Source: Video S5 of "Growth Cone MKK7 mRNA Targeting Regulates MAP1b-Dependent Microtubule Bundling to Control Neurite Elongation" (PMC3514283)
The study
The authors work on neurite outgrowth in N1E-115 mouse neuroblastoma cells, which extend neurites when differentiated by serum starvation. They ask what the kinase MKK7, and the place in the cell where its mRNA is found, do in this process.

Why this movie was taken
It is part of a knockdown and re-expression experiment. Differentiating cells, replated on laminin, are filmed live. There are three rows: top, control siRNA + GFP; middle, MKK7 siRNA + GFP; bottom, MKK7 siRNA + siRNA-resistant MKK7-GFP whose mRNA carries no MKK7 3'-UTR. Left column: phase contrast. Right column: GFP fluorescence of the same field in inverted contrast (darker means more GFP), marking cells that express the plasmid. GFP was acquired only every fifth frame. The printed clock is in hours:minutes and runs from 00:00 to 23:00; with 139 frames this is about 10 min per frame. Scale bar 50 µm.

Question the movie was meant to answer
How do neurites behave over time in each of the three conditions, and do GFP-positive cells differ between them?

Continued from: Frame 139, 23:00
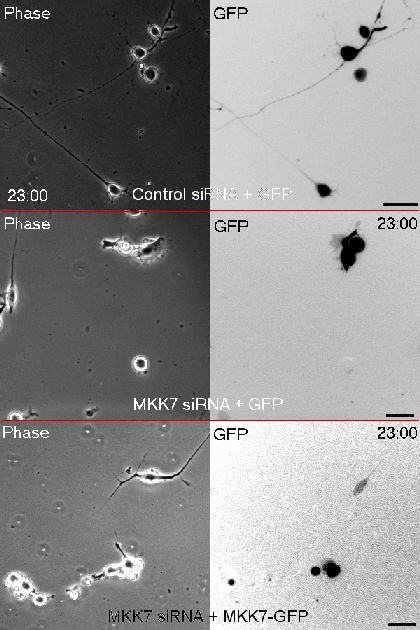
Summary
Serum-starved N1E-115 cells sprout several processes, then keep some and withdraw others. Persistence probably requires laminin adhesion and microtubule support to withstand contraction. Control cells pruned side branches while adding to established shafts: one fork arm grew from about 30 to 90 µm by 09:30, a newer neurite exceeded 200 µm by 15:30, and the beaded neurite recovered from tip retraction between 03:20 and 04:30, then was probably drawn out past 250 µm as its soma left. Controls also lost processes: a GFP-negative neurite with about 100 µm in view vanished between 10:20 and 10:30, another withdrew completely by 15:20, and a GFP-positive cell's thick neurite, in place for hours, retracted to about 65 µm between 22:00 and 23:00.

Knockdown cells began with one long neurite, which collapsed by 02:40. Afterwards they repeatedly sprouted, withdrew, rounded and respread: opposed processes disappeared between 01:50 and 02:00, regrew and failed again by 03:40 and 04:30, and an 80 µm process was lost between 19:20 and 19:40.

One MKK7-GFP cell, followed throughout, cycled much like the knockdown until about 06:00. It then trailed a neurite by 08:10, lengthened it past 200 µm by about 11:40, partly lost and regained it, and still had a long one at 23:00. Brighter MKK7-GFP cells crawled and clustered without lasting long neurites.

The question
The movie answers partly. GFP-positive control and knockdown cells differ clearly in persistence: both sprout, but controls carry long shafts at 09:30, 18:50 and 23:00, whereas knockdown cells bear short or transient processes (04:30, 09:30, 23:00). The difference is in how many shafts last for hours, not in how fast a neurite can collapse, since control neurites can also fail within minutes. Rescue is ambiguous. One MKK7-GFP cell keeps a long neurite (18:50, 23:00), after six hours without one and with deep retractions; brighter cells do not, and GFP-negative neighbours sometimes grow long neurites too. With few cells, one field per condition and no construct carrying the 3'-UTR, this movie supports MKK7 in neurite maintenance but cannot show whether mRNA location matters. In the study's companion movie (Video S6), a cell expressing MKK7-GFP with either 3'-UTR keeps a long neurite for most of the recording, which favours a role for the 3'-UTR; but it reuses the same control field and again follows about one cell per construct. GFP refreshed only every fifth frame, so phase contrast carries most of the timing.

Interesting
1. Brighter MKK7-GFP cells lacked lasting long neurites, while a fainter one kept its own. MKK7 dose may have an optimum, but the evidence is weak: the display saturates for hours, brightness partly reflects rounded, thick cells, and the fainter cell was the row's most strongly labelled at the start and faded later. Strongly labelled cells in the companion movie keep long neurites when the mRNA carries a 3'-UTR, so brightness alone is probably not harmful. Low confidence. Test: titrate inducible MKK7, with and without its 3'-UTR, and measure JNK activity and neurite lifetime.

2. Within one cell, a long neurite survived while others collapsed (MKK7-GFP cell, 08:20, 18:40 and 22:50; control branches, 15:30; the upper control cell at 23:00, with one long neurite kept and one retracting). Stability is therefore probably decided locally, by adhesion or microtubules. Confident in the selectivity, less in its cause. Test: image microtubules and adhesions live, then locally depolymerise microtubules or inhibit JNK.

3. Knockdown cells lost processes within about 10–20 minutes, then often rounded, suggesting that contraction overcomes weak support; in other neurons myosin II contraction retracts neurites rapidly [PMC4179426], and JNK inhibition causes retraction that requires MAP1B [PMC6953032]. Control neurites could go as fast, so knockdown may raise the chance of collapse more than its speed. Moderate confidence that retraction is active; whether MKK7 restrains contractility is a guess. Test: add blebbistatin or a ROCK inhibitor to knockdown cells; longer neurite lifetimes would support contraction, while microtubule stabilisation would test the alternative.

